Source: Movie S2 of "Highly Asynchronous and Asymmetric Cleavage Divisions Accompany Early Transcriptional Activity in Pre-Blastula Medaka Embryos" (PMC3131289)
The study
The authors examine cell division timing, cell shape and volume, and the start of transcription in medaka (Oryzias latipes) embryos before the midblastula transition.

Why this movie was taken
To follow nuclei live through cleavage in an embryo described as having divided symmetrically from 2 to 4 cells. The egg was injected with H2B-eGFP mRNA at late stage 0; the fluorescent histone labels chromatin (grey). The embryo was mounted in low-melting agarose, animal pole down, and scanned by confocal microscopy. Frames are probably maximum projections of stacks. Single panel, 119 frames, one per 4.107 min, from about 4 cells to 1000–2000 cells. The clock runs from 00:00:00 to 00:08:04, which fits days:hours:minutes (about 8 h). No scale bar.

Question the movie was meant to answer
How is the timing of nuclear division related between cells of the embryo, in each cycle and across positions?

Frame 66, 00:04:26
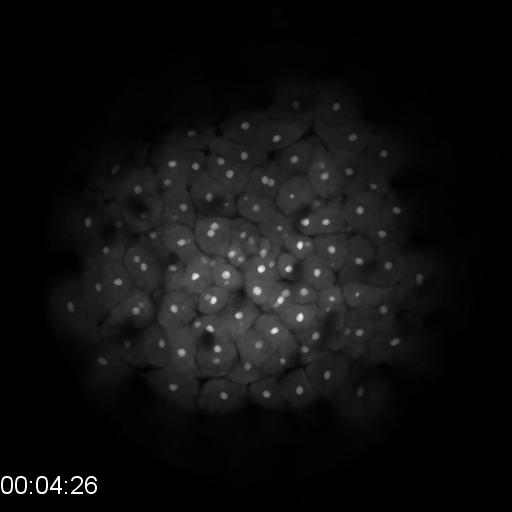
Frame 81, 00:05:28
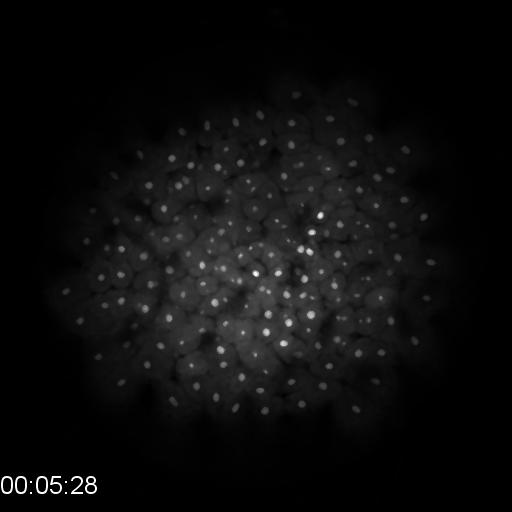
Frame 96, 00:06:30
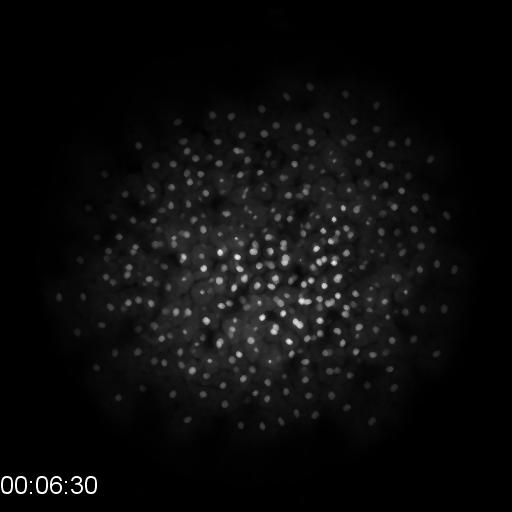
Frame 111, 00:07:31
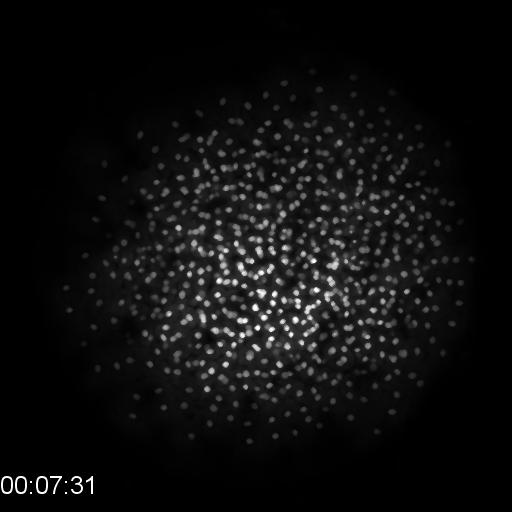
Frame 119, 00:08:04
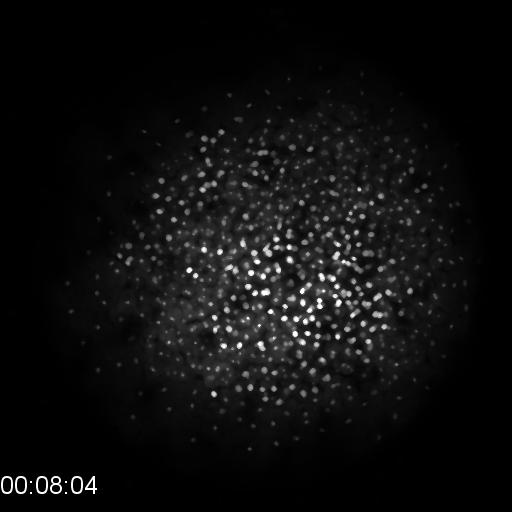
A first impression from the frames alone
A file of late cells recurs in nearly the same place in two successive mitoses. In the ninth round (frame 81) a curved file of nuclei stays large and bright while most inner nuclei shrink. In the tenth (frames 98-102) a similarly placed file is again the last to condense, well after its neighbours and even after the margin. The repeat argues against random timing noise. A linear arrangement one or two cells wide suggests a clone, a boundary between early blastomere territories, or a few superficial cells slowing first. This last case would be an early surface/deep difference in clock speed. Lineage is not tracked, so shared ancestry is a guess.

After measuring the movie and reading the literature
Most last-dividing inner cells share one ancestor
In one medaka embryo filmed before the midblastula transition, six of the seven last inner nuclei near one spot trace back by eye to a single cell of the 64-cell stage that itself divided on time.

The cause of the delay cannot be settled here: cell volume and depth are lost in projection, and the only automatic size measurement did not show small cells. What can be tested is ancestry.

The late file is real. In round nine some inner nuclei stay uncondensed while their neighbours enter mitosis, and in round ten a file in nearly the same place is again late. Neither file is pure: at frame 100 about half of 11 bright nuclei in the box lie outside the family described here. Among the most persistent, 6 of 7 at frame 102 and 4 of 5 at frame 103 belong to it. A left-lobe group is also very late.

Followed by eye, these nuclei are daughters of A, B and C. A and B are sisters, as are C and C', and their mothers come from one anaphase of a wedge-shaped cell at the 64-cell stage (frame 57). Of seven followed descendants in round ten six are late; the C' daughter is near normal, one cell was not followed, and one C daughter is less certain. Founder and daughters were on time. Delay appears in round nine, 1-3 frames, and grows to about 5-8; intervals of 20-21 frames, against an inner median of 16.4, show lengthening beyond late birth.

Population tests are mixed. For inner cells in round ten, daughter time rises 1.67 frames per frame of mother time and interval correlates with the previous interval (rho 0.43, n=98); a neighbouring mother predicts poorly (0.12 against 0.635). Against this, the inner slope one round earlier is 0.96, the whole-embryo slope is 0.87 with interval rho 0.11, and round-ten sister intervals resemble each other little more than neighbours' (0.23 against 0.15). Shared mothers make the p values optimistic. E was slow without late daughters; D, outside the clone, was late with a late daughter. Movie S3 shows a weak mother-daughter link and no comparable file.

Small volume is a guess from hand outlines (699 against 1140 px2 for the apparent sister), opposed by the automatic ones. Early slowing of surface cells is as plausible, since late inner cells tend to be bright.

The paper describes centre-first waves. Its Figure S3 has an early lineage widening its lead, read as position, and Figure S2 shows this embryo without marking the file or showing round ten. Figure S5 was not opened. A review already reports that size inequalities desynchronise zebrafish cells and may be inherited. This is one new example of a known kind, in one embryo.

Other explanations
(1) Surface cells slow before deep cells. For: A, B, C are locally bright (rank 0.8-0.88); brightness correlates with lateness in inner cells (rho 0.27-0.46). Against: mother-daughter correlation persists after brightness (partial 0.43-0.45); brightness is also raised by longer label build-up, and is an imperfect depth measure. On-time bright nuclei were not counted. 0.4 as main cause; it can coexist with shared ancestry.
(2) Late birth carried forward only. For: whole-embryo slope 0.87, round 8-9 inner slope 0.96. Against: clone intervals and inner round-10 slope 1.67. 0.15.
(3) Local position, for example the dark body beside P. For: round-10 sister intervals barely exceed neighbours; one non-clone nucleus (344,296) and the D family, at the same lower part of the file, are also late. Against: neighbouring mothers predict daughters poorly (0.12). 0.15.
(4) Small volume by unequal division. For: hand outline M1 699 px2, apparent sister 1140, two neighbours 874 and 1255. Against: watershed area rank M1 0.66, CP 0.43, P 0.29, A 0.76, B 0.77, C 0.97 (these outlines were poor). 0.3.
(5) Ploidy or failed division: none seen in the traced clone; untested otherwise. 0.05.
(6) Imaging artefact: 0.02.
These causes overlap and do not sum to one.

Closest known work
Nearest opened: PMC3131289 itself, Figure S3, where an early lineage keeps and widens its lead. Same: timing passed from mother to daughters. Left as new: a late inner family in rounds 9-10, traced to an on-time founder, against the centre-first wave. PMC10978805 (opened): review; cell-size inequalities regulate desynchronisation in zebrafish upon MBT, with indications that they are inherited, citing Kane and Kimmel 1993, Kimmel 1995, Keller 2008, Olivier 2010 (none opened); it also links medaka desynchronisation to unequal cleavage. Differs: species, stage, and here size is untested. PMC13680386 (opened by keyword): fixed zebrafish embryos, metasynchrony to asynchrony; no live lineage in the passages read. PMC4309120 (abstract only): cycle length and volume in C. elegans.

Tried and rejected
Watershed areas merged and split cells; they are reported because they went against small volume. Raw mother-daughter timing was rejected as proof of an inherited clock, since a late birth makes it expected. An early automatic pass gave A a wrong second daughter (326,206), replaced by eye from frames 86-94. Cell E lingered in mitosis in round 9, yet its daughters were on time by eye: a case against simple inheritance. D, outside the clone, was late and had a late daughter (frame 102): lateness is not special to this clone. The hypergeometric value in a check was chosen after seeing the data, wrongly assumed A, B and C to be the three latest mothers, and is dropped. Not run: timing of the progeny of M1's sister as a control, interval tests without the clone, a count of on-time bright nuclei. Round 11 could not be followed.

